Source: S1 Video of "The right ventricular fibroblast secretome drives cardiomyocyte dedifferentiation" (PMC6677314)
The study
The authors collect serum-free medium conditioned for 48 hours by cardiac fibroblasts from the right ventricle of calves with pulmonary hypertension (from two weeks at reduced atmospheric pressure) or of control calves. They put it on heart muscle cells freshly isolated from healthy adult rats and test whether substances released by the fibroblasts change these cells.

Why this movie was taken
It shows living adult rat ventricular myocytes, plated on laminin, after 4 days in conditioned medium from pulmonary hypertension fibroblasts. Single panel with a black border, 10X magnification; no control condition is shown. It is a transmitted-light view that looks like phase contrast, the method the paper gives for following these cultures; no fluorescent marker is described. The paper followed some cells on grid-marked coverslips; the pale straight and curved lines in the background may be such marks, but this is not stated. No clock or scale bar is printed, and the frame interval and playback speed are not given; many frames are repeats.

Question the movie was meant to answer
After 4 days in this medium, what do the cells look like, and what, if any, activity do they show?

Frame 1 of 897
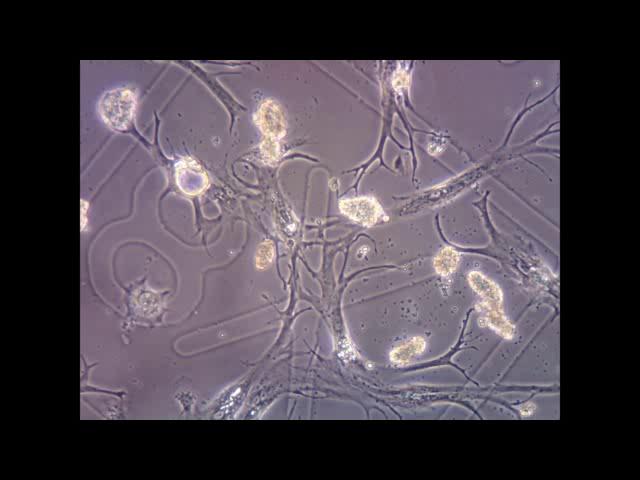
The cells here are ventricular myocytes from healthy adult rats, on laminin, which their integrins grip. In the heart each is a striated, rod-shaped cell: an action potential admits calcium, the sarcoplasmic reticulum releases more, and the sarcomeres shorten. Healthy isolated ventricular myocytes are normally quiescent unless paced. Their shape in culture depends on conditions: adult rat myocytes kept serum-free with albumin showed little elongation (PMC8836542), whereas in serum they round up, lose striations and begin to spread from about day three (PMC5161327). The experiment asks whether substances secreted by fibroblasts from pulmonary hypertensive hearts can change form and activity without any fibroblasts being added.

After four days, many cells have abandoned the rod. They have flattened and sent out long, tapering, repeatedly forked processes, some reaching or crossing neighbours, which implies extensive remodelling of cytoskeleton and adhesions. One elongated cell still has a thick body packed with granules and vacuoles but branches at one end, probably an intermediate between rod and arborised form. No striations can be resolved at this magnification, so sarcomere loss cannot be judged. The compact, refractile, granular cells have not spread; they may be hypercontracted, dying or dead, a common fate after isolation, or alive and rounded before spreading.

With no marker, a few non-myocytes cannot be excluded, and without a control the shape cannot be attributed to the medium from this movie alone. A still frame cannot show whether any cell contracts.

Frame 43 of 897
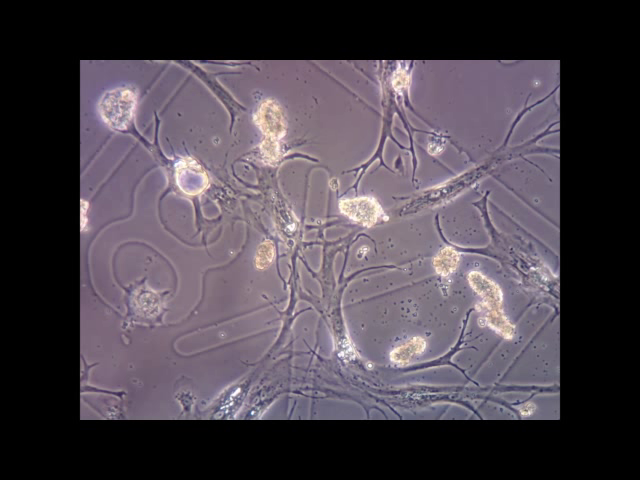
The spread cell below the elongated granular cell is probably relaxing from a contraction already under way when the movie began. Its granular body starts displaced and settles into its resting position by about frame 37, while its forked tip and curved process stay where they are. Sarcomeres that survived, or were rebuilt, would pull the cytoplasm together in this way, with the processes held to laminin by their adhesions.

The other cells are mechanically quiet. The branched cells hold their processes and the elongated cell keeps its length. One small bleb on the compact cell facing the elongated cell's frayed end wobbles, but the body behind it does not shorten, so this need not be a contraction.

A single relaxation, with its start unseen, does not yet establish a rhythm. No process grows or retracts, which is expected because outgrowth usually takes hours to days and this interval is probably short.

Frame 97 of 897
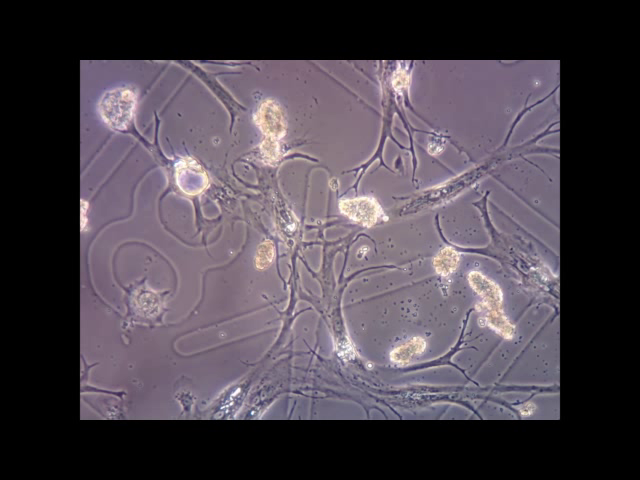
Several myocytes now twitch, each on its own schedule. The spread cell below the elongated one contracts at about frame 55 and relaxes by the low 70s. A granule-packed cell at the end of the bundle of long cells beneath the large arbor follows at about frame 73, and a granular cell midway along that bundle at about frame 79. At about frame 89 the large branched cell shortens: the granules in its trunk and base are drawn toward one another, and they are still held together at frame 97. A granular spread cell in the middle of the network, near the stacked pair of compact cells, moves weakly at the same time.

Granules that converge and then return mark active shortening, most likely triggered by a rise in cytoplasmic calcium. The movements are small and stay within the cell bodies, because the branch tips do not shift, so the contracting cells seem to be pulling against firm adhesions. Nothing here paces the cells as far as the description says, so the beats are probably spontaneous. The compact refractile cells stay still.

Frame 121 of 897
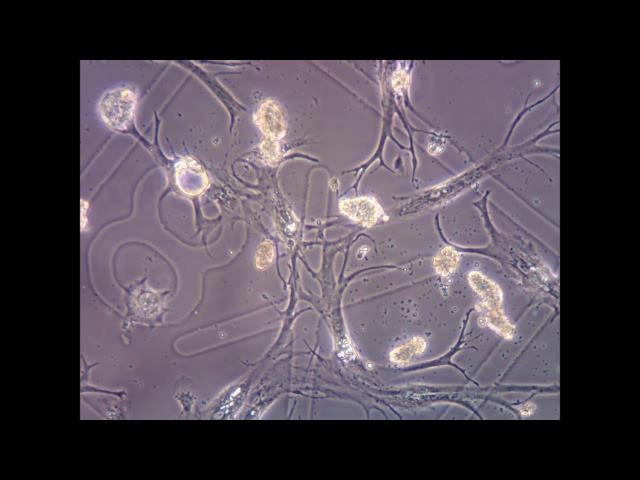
The large branched cell relaxes. The granules in its trunk and base, drawn together since about frame 89, return to their resting positions by about frame 109, and the weakly moving granular cell in the middle of the network settles at about the same time. The contraction therefore lasts roughly 20 frames, and the return to the same positions shows a twitch and not a lasting contracture or a drift of the cell.

No other cell starts to contract before frame 121. The arbor keeps its branch angles throughout, probably because adhesions to laminin carry the tension and the elastic cell body re-lengthens as cross-bridges detach. This short quiet stretch fits a beat that is infrequent in each cell. Without a known frame interval the twitch duration cannot be put in seconds.

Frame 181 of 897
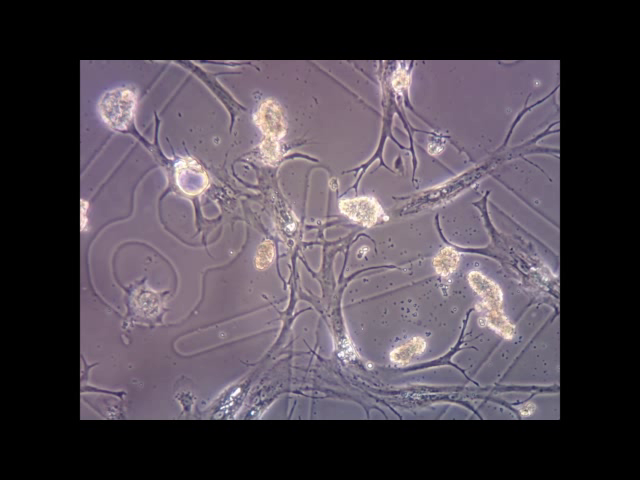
Contraction spreads through much of the field without becoming one shared beat. At about frame 125 four cells shorten almost together: the spread cell below the elongated one, the granule-packed cell and the mid-bundle granular cell beneath the arbor, and the forked cell topped by a small refractile body. The flat granular cell beside the rounded cell with a clear interior contracts alone at about frame 143. The elongated granular cell shortens for the first time at about frame 167, its granules moving together by roughly a hundredth of its length, and the central granular cell and the spread cell join at about frame 179.

The cluster near frame 125 could mean that some cells are electrically coupled, but the spread cell and the granule-packed cell had contracted separately before, so chance overlap explains it as well. Most of these cells therefore behave as independent oscillators. The elongated cell and the arborised cells both beat, so extensive spreading has not abolished contraction. The compact refractile cells do not shorten.

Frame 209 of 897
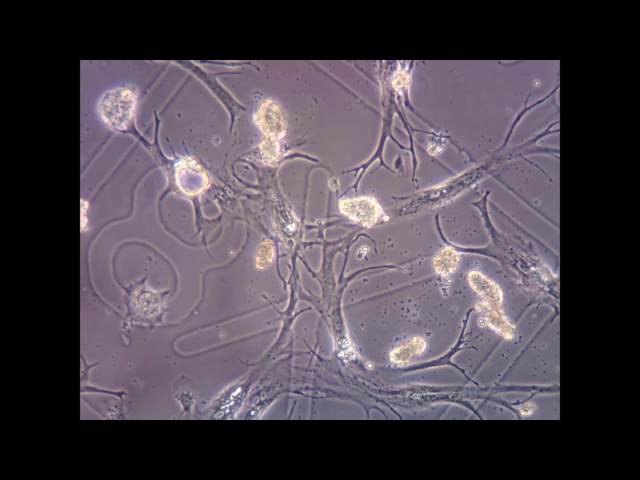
Some myocytes relax as others begin to contract. The spread cell, the central granular cell and the elongated granular cell all return to their resting positions by about frame 197. Meanwhile the granule-packed cell beneath the arbor shortens from about frame 187 and the forked cell topped by a refractile body from about frame 197, and both are still shortened at frame 209.

One cell contracting while its neighbours relax argues against a single pacemaker driving the field. The elongated cell's granules come back to the same spacing, so its shortening was reversible and not the onset of hypercontracture. The large branched cell stays at rest, with the granules at its base unmoved since its earlier twitch. Neither calcium nor voltage is reported, so whether each twitch follows an action potential or a calcium release from the sarcoplasmic reticulum alone is unknown.

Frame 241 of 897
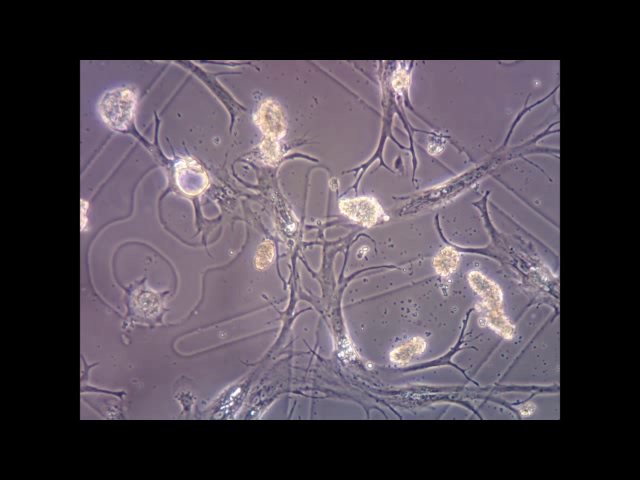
The granule-packed cell beneath the arbor and the forked cell with the refractile body relax soon after frame 211, and the spread cell below the elongated one begins its next twitch at about frame 213. It recovers by about frame 231, and the field is quiet at frame 241.

The spread cell has now contracted several times, with 34 to 70 frames between starts, so its beating is repeated but irregular. Automaticity needs a resting potential that is unstable, or calcium stores that discharge by themselves. In a healthy ventricular myocyte a strong inward-rectifier potassium current opposes the first of these, so partial loss of that current during remodelling is a reasonable guess. The elongated granular cell keeps its length and the gap at its frayed end throughout, which shows that it beats much less often than its neighbour.

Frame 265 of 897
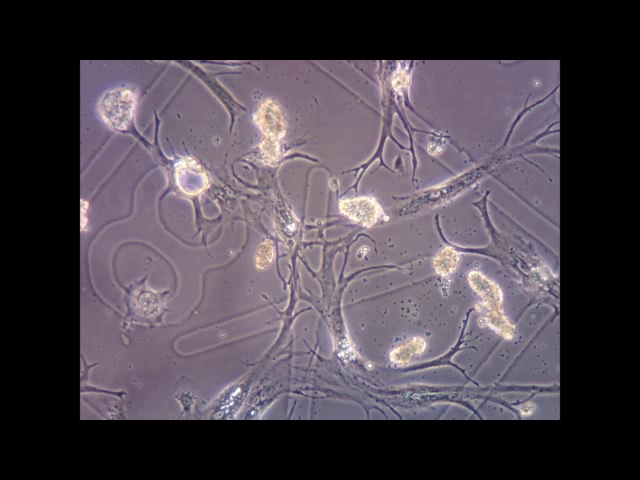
Two cells contract while the rest of the field stays still. The granule-packed cell beneath the arbor gives a weak twitch from about frame 249, and the spread cell below the elongated one shortens from about frame 255 and is still displaced at frame 265. The granules in the spread cell's body shift together, but its curved process beside the round, granular cell is not pulled, so the force is taken up inside the body or at its adhesions.

The granule-packed cell moves less than in its earlier beats, so the size of its contraction varies from beat to beat. Varying calcium release would do this, although slight changes in how the movement lies in the focal plane cannot be excluded. The elongated granular cell keeps its length, and the rounded cells keep their outlines, with no swelling or collapse and therefore no sign of death under way.

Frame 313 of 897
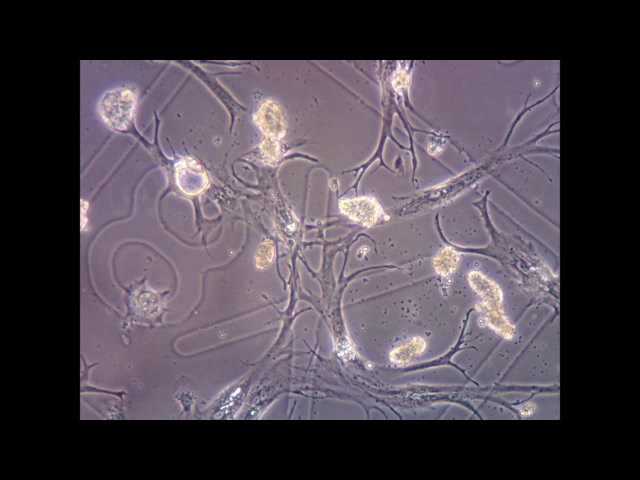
The spread cell relaxes just after frame 265, the granule-packed cell beneath the arbor contracts from about frame 285 and relaxes soon after frame 301, and the large branched cell shortens again at about frame 309. Its trunk and base granules are drawn together as in its first twitch and are still so at frame 313.

The second twitch of the large branched cell starts about 220 frames after the first, whereas the spread cell and the granule-packed cell usually contract every 30 to 100 frames. Each cell therefore seems to set its own pace, as expected if automaticity arises cell by cell. Its movement also repeats the earlier one closely, so the contractile apparatus pulls along the same line each time. The elongated granular cell and the compact cells are at rest.

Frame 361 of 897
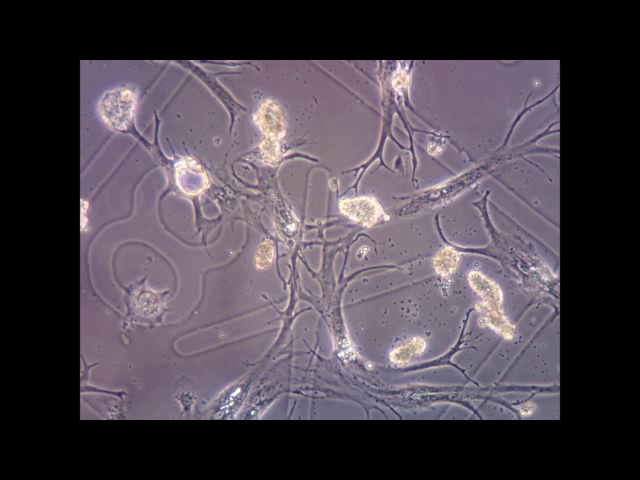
The large branched cell relaxes by about frame 321, with its base granules back in place, just as the mid-bundle granular cell beneath it gives a small twitch. At about frame 337 the forked cell topped by a refractile body and the granule-packed cell shorten together, and the spread cell below the elongated one follows at about frame 355; it has only partly settled at frame 361.

The forked cell and the granule-packed cell lie far apart with quiet cells between them, so their shared start is more likely coincidence than conduction. Within each cell the granules move toward a common centre and return, while the branch tips hold still. The elongated granular cell keeps its length and the compact cells do not shorten. The remodelled cells thus keep a working contractile apparatus, even if sarcomeres cannot be seen.

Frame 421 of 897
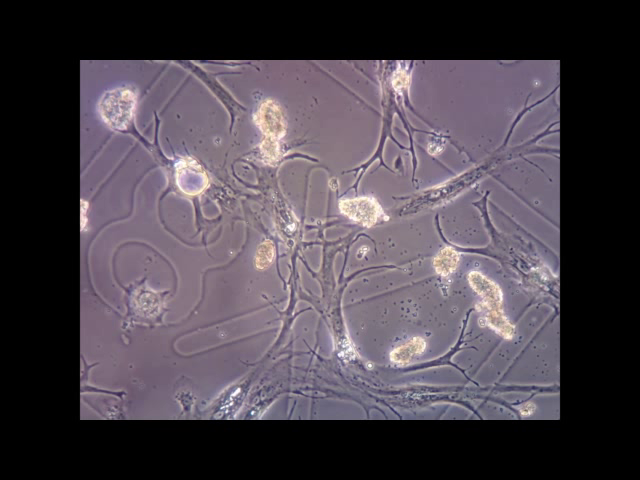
The elongated granular cell shortens for the second time, at about frame 391, and its granules return after about frame 407. This is some 220 frames after its first twitch. The spread cell below it contracts at the same moment and again at about frame 415. At about frame 409 the rounded cell with a clear interior moves: its rim and the spread cell around it shift together.

The shared start of the elongated and spread cells could reflect a contact between them, but the spread cell has beaten many times alone, so any coupling is not obligatory. The spread cell's three latest starts are only 24 to 36 frames apart, faster than its usual rhythm, a short run of the kind that unstable calcium cycling or changing pacemaker currents could produce. Movement of the rounded cell may come from its own contraction or from the flat cell it lies on; these cannot be separated here.

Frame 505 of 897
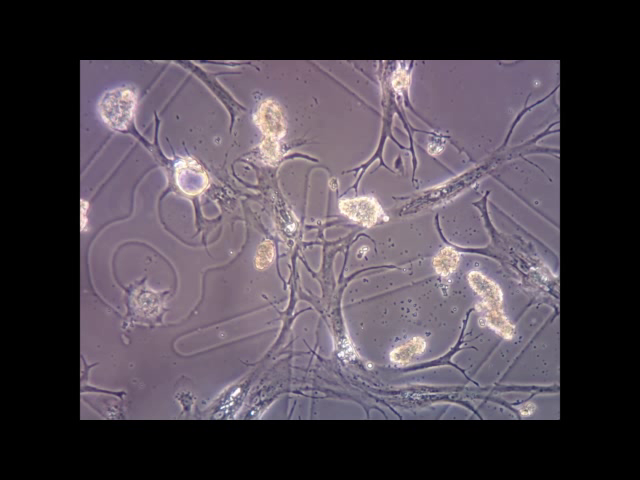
The asynchronous beating continues. The granule-packed cell beneath the arbor contracts from about frame 427, the flat granular cell beside the clear, rounded cell from about frame 433, the spread cell from about frame 479 and the central granular cell from about frame 485. All have relaxed or nearly relaxed by frame 505. In the flat granular cell the granules on opposite sides move toward each other, which is true shortening and not a sideways tug from a neighbour.

The flat cell's twitch comes 24 frames after the movement of the rounded cell it touches, so one may have excited or stretched the other, but a single pair proves nothing. The elongated granular cell stays at rest. More than halfway through the movie, the cells show an arborised form that is stable and beats spontaneously, with brief, small twitches at a rate set by each cell.

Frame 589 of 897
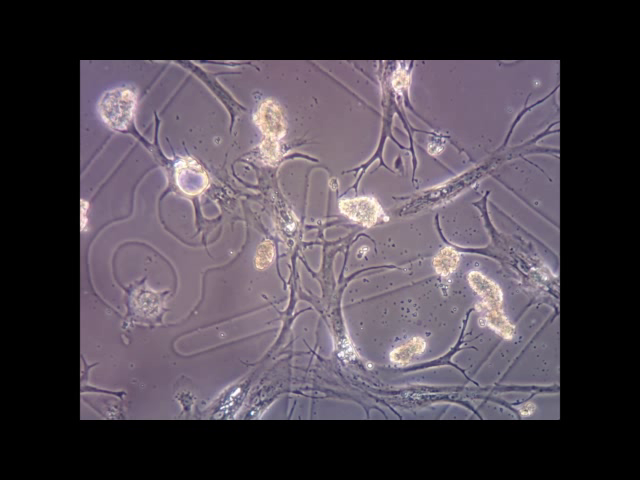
Nearly every beating cell type in the field contracts in this interval. The granule-packed cell beneath the arbor twitches from about frame 509 and again from about frame 559, the spread cell from about frame 527, the elongated granular cell from about frame 533 and the forked cell with the refractile body from about frame 551. The central granular cell and the spread cell shorten together at about frame 585 and are still shortened at frame 589.

During its second beat the granule-packed cell is joined, from about frame 569, by the long cell lying against it, which had not moved with its earlier beats. The close contact and short delay suggest that excitation or stretch can sometimes pass between neighbours, but not reliably. The elongated cell's third twitch comes sooner after the second than the second did after the first, so its rhythm is irregular too. The compact cells remain still.

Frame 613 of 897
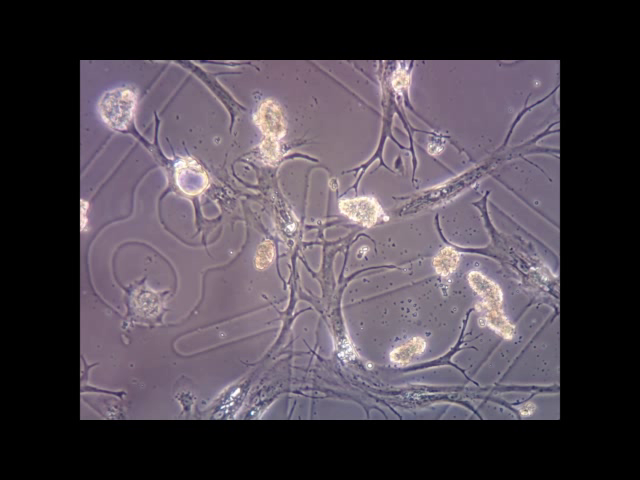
The large branched cell twitches again. As the central granular cell and the spread cell relax near frame 601, its trunk and base granules are drawn together from about frame 603. At about frame 609 the granule-packed cell and the mid-bundle granular cell beneath it also shorten, and all three are still displaced at frame 613.

The small round body beside the branched cell's base is not dragged by the twitch, so it probably sits on the substrate or on another cell. The mid-bundle cell started just as the branched cell's previous twitch ended, and now it starts a few frames after this one. Because these two overlap, coupling is possible, but the mid-bundle cell has also contracted without the branched cell. The branch tips keep their positions, so the arbor itself is again not deformed.

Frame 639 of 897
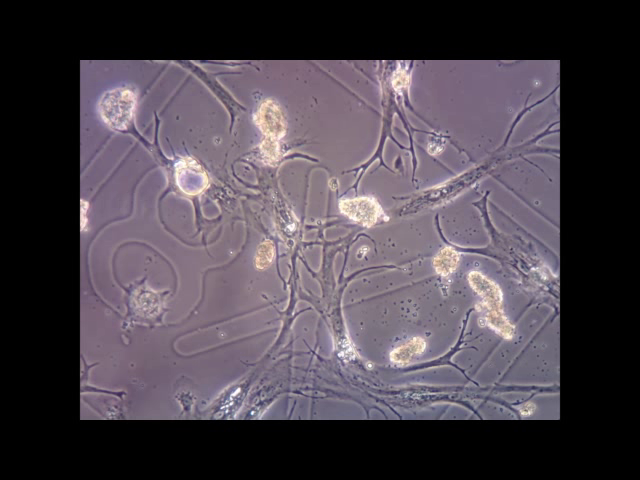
The cells beneath and within the arbor relax in turn. The large branched cell is back at rest by about frame 621, the mid-bundle granular cell by about frame 627 and the granule-packed cell by about frame 639. As they finish, the spread cell below the elongated one starts its next twitch and is shortened at frame 639.

All three relaxing cells recover their earlier granule positions, so repeated beating causes no cumulative shortening over the stretch seen so far. Full relaxation needs calcium to be pumped back into the sarcoplasmic reticulum or out of the cell, and these remodelled cells evidently still do this well enough to re-lengthen. The forked process near the two-lobed compact cell keeps its side branches, and the compact cells keep their outlines with no contraction.

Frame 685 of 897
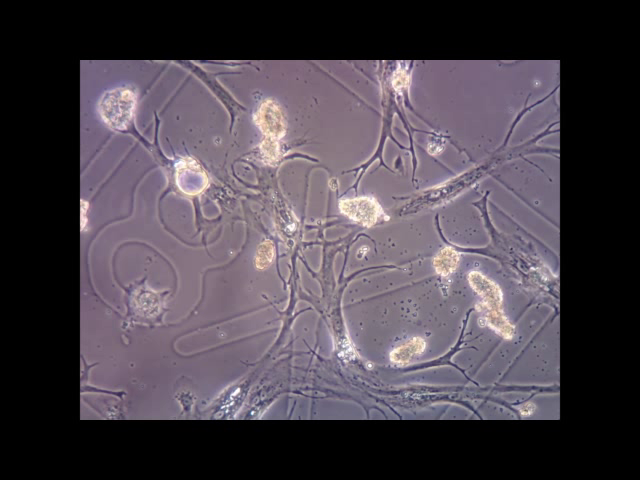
The spread cell relaxes after about frame 655, and three other cells contract after it. The forked cell topped by a refractile body shortens from about frame 663 and recovers by about frame 681. The granule-packed cell beneath the arbor starts at about frame 677 and the rounded cell with a clear interior moves again at about frame 681, and both are still displaced at frame 685.

The rounded cell's second movement comes about 270 frames after its first and has the same pattern, so it is a recurring contraction of that cell or of the spread cell beneath it, and not random jostling. The elongated granular cell lies at rest with its vacuole spacing unchanged, although the spread cell close to it has just contracted, which shows again that the two usually fire independently. The compact refractile cells stay still.

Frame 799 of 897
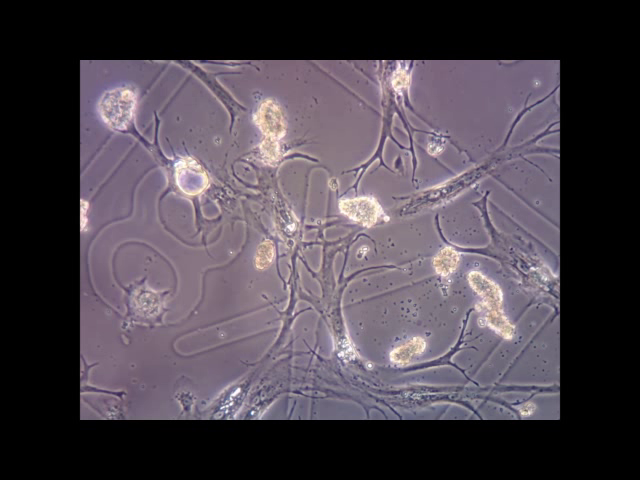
Beating moves from cell to cell across the field. The spread cell twitches from about frame 693, the flat granular cell beside the clear, rounded cell from about frame 709, the granule-packed cell from about frame 733, the central granular cell from about frame 745 and the large branched cell from about frame 763. The elongated granular cell and the spread cell shorten together at about frame 781; the spread cell has recovered and the elongated cell is almost relaxed at frame 799.

The flat granular cell again follows the rounded cell it touches, now by 28 frames, which makes a link between the two somewhat more plausible. The order of the other beats does not repeat earlier sequences, so no travelling wave or common pacemaker is evident. Through all of this the arborised cells neither extend nor retract their processes, and the compact cells do not contract. Form is stable while activity is intermittent and local.

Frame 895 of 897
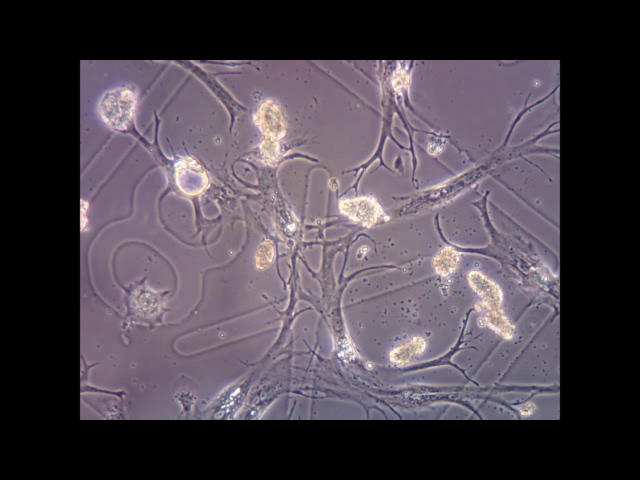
The myocytes end the movie flattened, arborised and beating. The mid-bundle granular cell twitches from about frame 805 and the forked cell with the refractile body from about frame 817. The spread cell and the granule-packed cell start together at about frame 833. The spread cell contracts again with the rounded, clear cell at about frame 869, and the granule-packed cell begins one more beat at about frame 887 and is still shortened at frame 895. The elongated, central and large branched cells are at rest.

The movie therefore shows about sixty contractions in at least nine cells, each brief, confined to the cell body and followed by full relaxation. Some cells contract about every 55 frames and others only every 130 to 280 frames, all irregularly and without consistent synchrony. Many cells have thus lost the rod but kept, or rebuilt, the ability to contract spontaneously. The compact refractile cells show no contraction. Real rates, the trigger of each beat and the part played by the conditioned medium need a known frame rate, calcium or voltage signals, and cells in control medium.

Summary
In the heart, an adult ventricular myocyte is a rod whose aligned sarcomeres shorten when an action potential triggers calcium release. Here, myocytes from healthy rats have spent four days on laminin in medium from pulmonary hypertension fibroblasts. By frame 1, many have become flattened cells with forked processes, which implies remodelling of cytoskeleton and adhesions. One long granular cell still resembles a rod with branching ends, while compact refractile cells remain largely unspread.

The remodelled cells beat spontaneously. From frame 1 to frame 895, at least nine spread, branched, elongated or rounded cells together make about sixty brief contractions. In each, the granules of the cell body are drawn together and then return, typically within 10 to 30 frames, while branch tips stay fixed, probably by laminin adhesions. Shifts are small, about a hundredth of the length of the elongated cell. The spread cell below the elongated one and the granule-packed cell beneath the large arbor contract about every 55 frames; the others do so every 130 to 280 frames, all irregularly. Neighbours are usually out of step, and starts coincide no more often than chance predicts. No process grows or retracts. Real time is unknown and many frames repeat, so these intervals cannot be turned into a rate in seconds.

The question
The movie answers both parts for this medium. Form is clear in every frame: many cells are flattened and arborised, mixed with a more elongated cell and compact or rounded ones. Activity is also clear: many of the remodelled cells contract and relax spontaneously and mostly independently. Good examples are the large branched cell (from frames 89, 309, 603 and 763), the elongated cell (167, 391, 533 and 781) and the central granular cell (485, 585 and 745). The compact refractile cells show no contraction, though some could be alive. The movie does not show whether sarcomeres are aligned, whether action potentials or spontaneous calcium release trigger each beat, or whether control medium would give the same result. Without a control, neither form nor beating can be attributed to fibroblast substances from this movie.

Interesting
1. Beating is asynchronous even where cells touch or overlap, so early automaticity seems to belong to single cells. In the paper's other movie, after 26 days of exposure with 1% serum added, a broad multicellular strip contracts repeatedly as one unit, so coupling may develop with time, although serum and age differ together. Confidence is high for the asynchrony and low for the cause. Voltage imaging and connexin-43 staining over days would test it.

2. A few pairs hint at partial coupling. The flat granular cell contracted 24 and 28 frames after the rounded, clear cell beside it (409 then 433; 681 then 709), but its first beat had no such forerunner. A long cell joined its granule-packed neighbour once, at about frame 569. Confidence is low. Pacing one cell while imaging calcium in both would test it.

3. Contraction in arborised cells contrasts with oncostatin M, which in cultured adult rat cardiomyocytes induces extensions and dedifferentiation but lowers beating (PMC8836542). If the medium causes both changes seen here, oncostatin-like signalling alone would not explain them. Reduced inward-rectifier current or leaky calcium stores are possible sources of the automaticity. This is a guess. Current recordings and ryanodine or ivabradine in both media would test it.

4. Some rounded cells seem joined to processes, including the granular cell on a dark stalk and the spiky cell. In serum, adult rat myocytes round up, lose striations and then spread from about day three (PMC5161327), so some rounded cells here may be alive and re-spreading. Overlap is an alternative. Following single cells daily with a viability dye and a sarcomere label would test it.

5. The small bleb on the compact cell facing the elongated cell's frayed end wobbles through the movie, unrelated to the beats around it and without shortening of its own cell body. It is probably passive motion of a loosely attached bleb.

